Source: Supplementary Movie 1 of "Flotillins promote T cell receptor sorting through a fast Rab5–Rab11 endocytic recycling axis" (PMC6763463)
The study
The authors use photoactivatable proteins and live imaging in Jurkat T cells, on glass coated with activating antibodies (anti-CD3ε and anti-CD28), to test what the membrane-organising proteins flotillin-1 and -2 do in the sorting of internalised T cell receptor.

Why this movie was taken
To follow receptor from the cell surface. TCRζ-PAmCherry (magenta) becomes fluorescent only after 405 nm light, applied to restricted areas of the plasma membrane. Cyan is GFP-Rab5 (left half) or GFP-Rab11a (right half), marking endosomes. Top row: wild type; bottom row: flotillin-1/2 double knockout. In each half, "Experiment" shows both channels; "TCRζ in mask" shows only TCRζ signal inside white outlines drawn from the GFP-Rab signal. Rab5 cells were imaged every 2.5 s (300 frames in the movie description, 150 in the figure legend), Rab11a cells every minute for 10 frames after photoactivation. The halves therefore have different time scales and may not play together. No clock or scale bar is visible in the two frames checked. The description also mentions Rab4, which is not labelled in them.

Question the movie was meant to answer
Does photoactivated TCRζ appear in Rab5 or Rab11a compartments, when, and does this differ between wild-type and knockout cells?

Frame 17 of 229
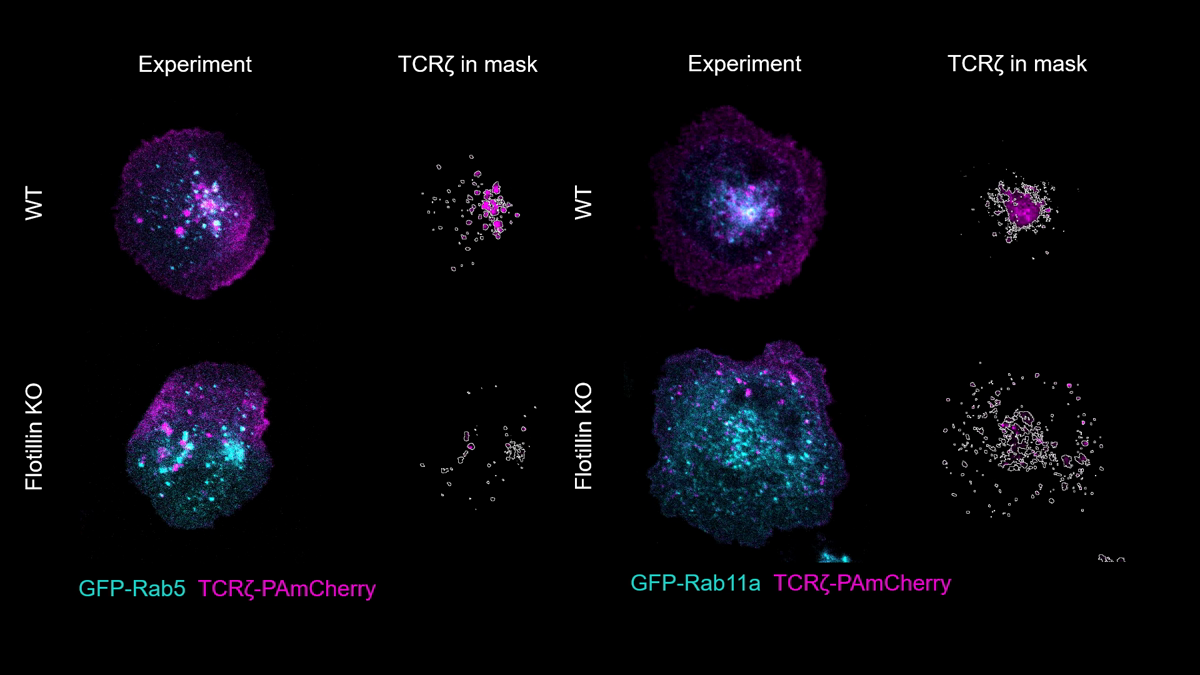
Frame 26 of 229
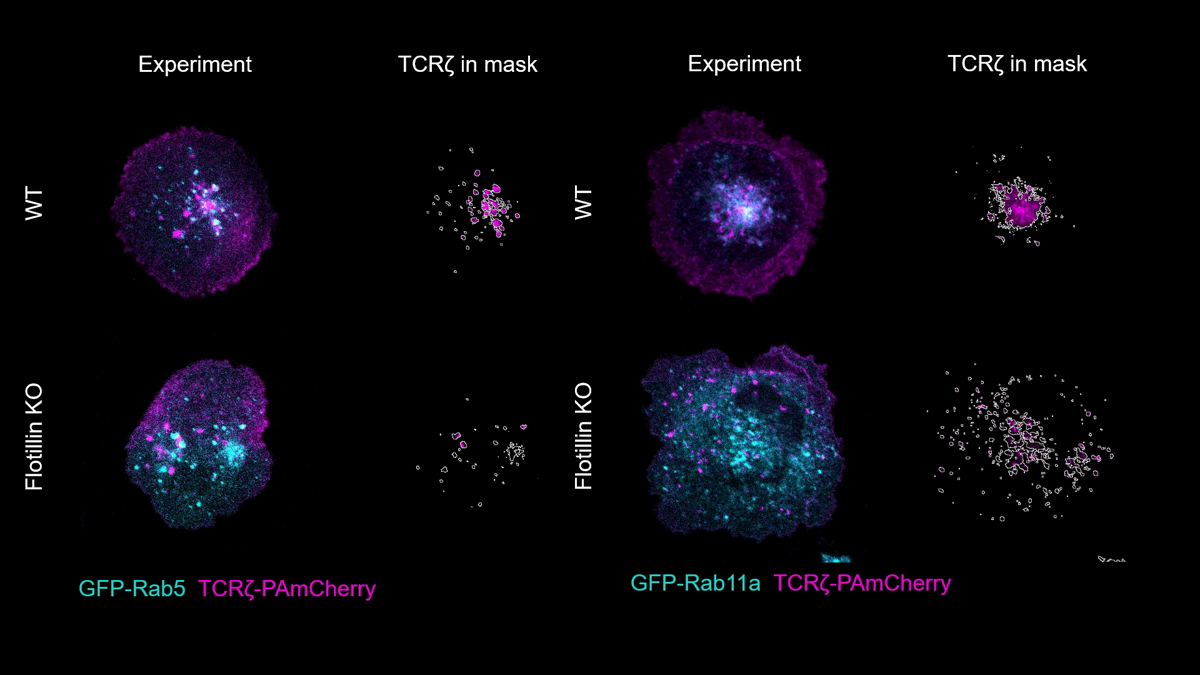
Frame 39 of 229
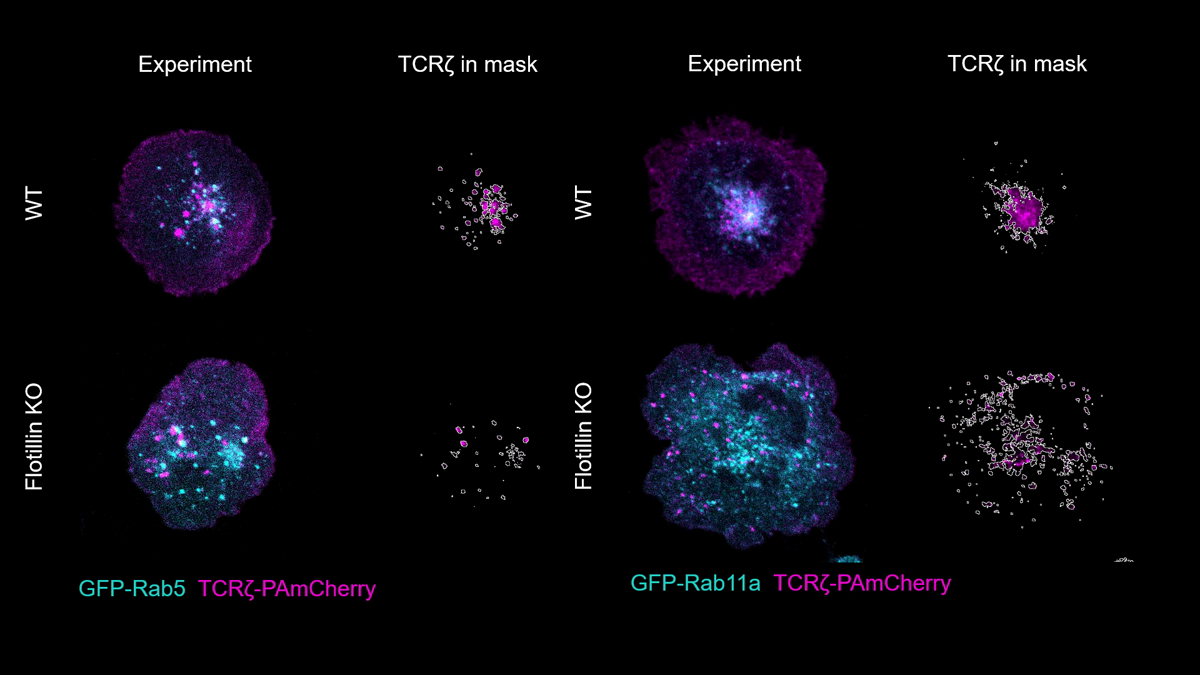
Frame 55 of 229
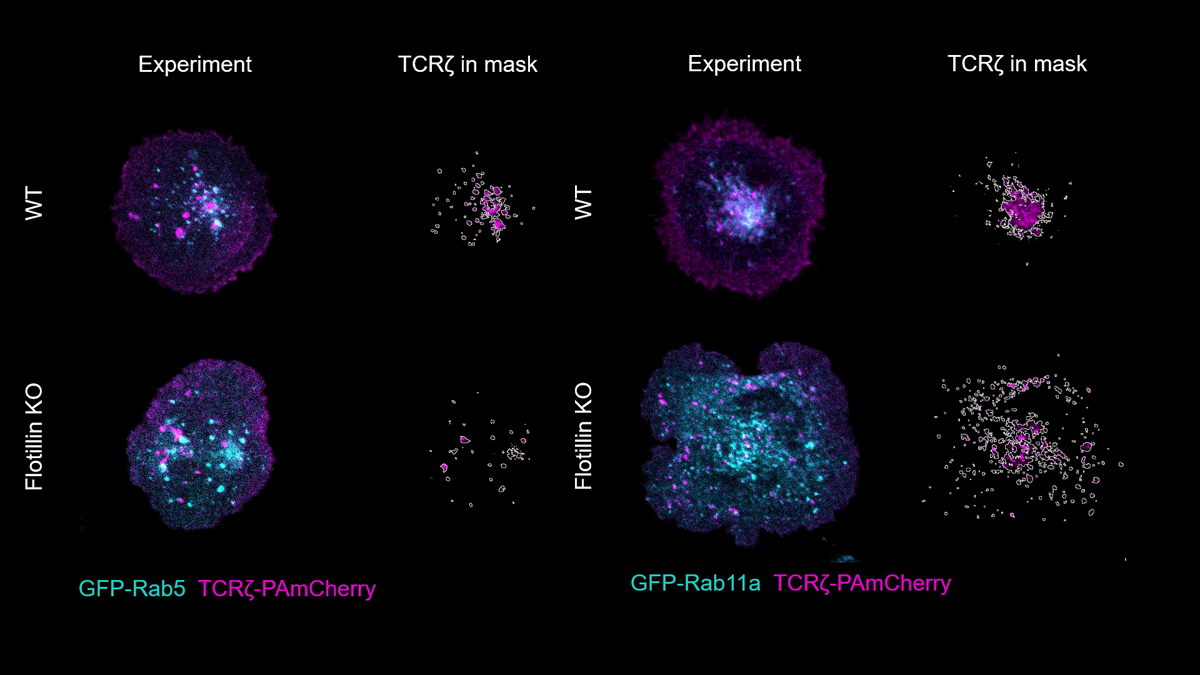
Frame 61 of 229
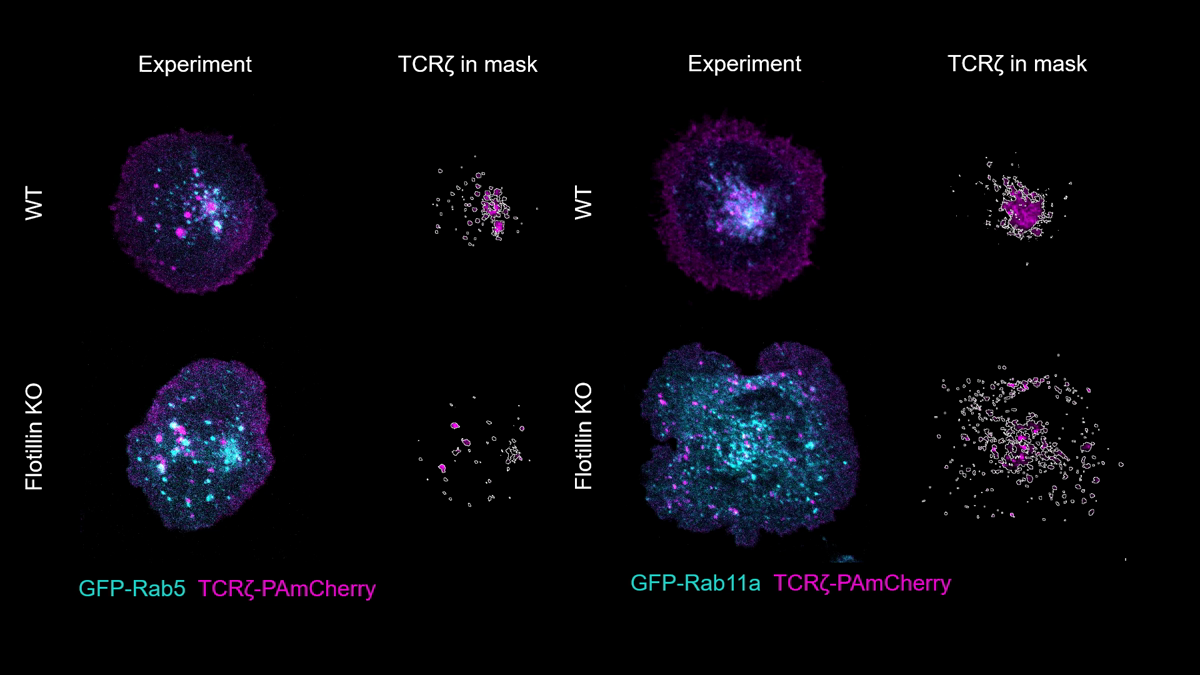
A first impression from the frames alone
Knockout receptor carriers increasingly sit against Rab5 endosomes while wild-type puncta become almost free of Rab5. In the frames, knockout TCRζ puncta repeatedly gather, arch around and rest against the same Rab5 endosomes over many images, and few masks fill. By the notes' measurements, contact rises from about 57% to about 85%, against 33-44% for displaced positions. Wild-type bright puncta go the opposite way. Inference: without flotillins, carriers may still reach and tether to early endosomes but stall before fusion or content mixing. Alternatively, receptor may be held in a subdomain or an unmarked compartment attached to Rab5. This would put the defect after transport and before sorting, rather than at uptake.

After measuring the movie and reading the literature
Receptor vesicles linger beside early endosomes
In one T cell lacking flotillins, one receptor vesicle stayed beside an early endosome for 54 successive images without lasting merging, but the one normal cell had more long-lasting neighbours and touching did not rise as first claimed.

A receptor taken in from the surface passes through early endosomes, marked by Rab5, before it is sorted and returned. The first reader saw knockout carriers settle against Rab5 endosomes more and more while wild-type carriers lost Rab5, and proposed that flotillins act after docking. The evidence is one cell of each genotype.

Three results go against that reading. In the knockout cell, touching at the edge without overlap is no commoner than at displaced positions. Long-lasting pairs are commoner in wild type: 10 of 50 pairs stayed within 7 px for 12 or more updates, against 1 of 65 in knockout. And no fusion event was found in either cell to show what success would look like.

The pictures themselves are real. Carriers and Rab5 bodies form pairs and stacks, with channels aligned and scanned simultaneously. One knockout pair stayed close for 54 steps. Around one bright Rab5 body the receptor peak approached to 1.4 px and drew away, with no lasting gain. Near pairs moved together more in knockout than in wild type, although part of this is shared local motion.

The stated rise is not reproduced. Total knockout contact went from 38 to 45% (control 26 to 32%) or from 33 to 38% (control 19 to 23%). One loose setting rose from 41 to 54%, and wild type rose there too. The wild-type decline is real for its brightest puncta, 45 to 8%, and holds at the top 0.8% of pixels, but not when dimmer objects are included. Receptor signal also fades more in wild type.

Overlap does differ: receptor inside the Rab5 mask falls from 25 to 6% in wild type and is 12-19% in knockout. The paper plots this as reduced entry and slower exit (Fig. 1f,g); in the second knockout line both slopes fall. Fig. 1e appears to show the same knockout cell at 300 s with most carriers apart from Rab5 (by eye).

I favour ordinary contact on top of the published defect. A single misshapen endosome with separate domains remains a rival, since knockout receptor endosomes are irregular by electron microscopy and 4 px (about 0.3 µm, inferred) is close to the resolution limit. Docking without fusion is untested rather than excluded. Docking and altered cargo flow are known for another sorting protein. What is left as new is one long pair in one cell.

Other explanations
1. Tethered but unable to fuse or mix without flotillins (about 7%). For: one 54-step pair, co-motion, approach and separation without lasting transfer. Against: edge-only contact at chance, more long pairs in wild type, no steady rise. Tests needed and not possible here: a fusion positive control, many cells per genotype, EM of touching pairs, flotillin re-expression.
2. One misshapen endosome with separate TCRζ and Rab5 domains (about 20%). For: co-motion, stacks, white junctions, irregular knockout TCRζ endosomes by EM (Fig. 4g,h). Against: partner distance changes. Not separable at this resolution.
3. Bleaching, saturation and threshold effects produce the genotype contrast (about 13%). For: TCRζ red signal falls about 22 to 7 in wild type, 19 to 12 in knockout; the contrast vanishes at the top 1.5% of pixels. Against: it persists at the top 0.8%.
4. Misregistration or channel delay: rejected.

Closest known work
Nearest result: PMC6763463 (source, opened): same experiment; reports reduced entry and slow exit from Rab5, not contact between separate bodies. Nearest outside: PMC9359993 (opened at passages): Rab5 vesicles dock on sorting endosomes by kiss-and-run; SNX6 loss gives more co-localisation, probably longer docking, and lost cargo flow; other protein, in worm and HeLa. PMC5913236 (opened at passages): photoactivated TCRζ uptake in Jurkat cells; the passages read do not treat Rab5 contact. Abstracts only: PMC10397212 (contact drives early endosome maturation), PMC8186482 and PMC12143387 (tethered late organelles after SNARE loss). Left as new: a description of one long-lasting TCRζ/Rab5 pair in one knockout cell.

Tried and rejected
Channel shift (peak at zero). Displaced and time-shifted controls. Fixed and fraction-matched segmentation, 3 and 4 settings: none gave 57 to 85% in knockout. Edge-only contact: at chance. Pair runs: more long ones in wild type. Co-motion by distance: higher in knockout, but partly shared local motion. Following one Rab5 body for transfer: no lasting gain. Mask panels: wild-type magenta area falls 414 to 12 px, knockout 0-93 px. Flotillin-2 movie: inset boxes may disturb segmentation.

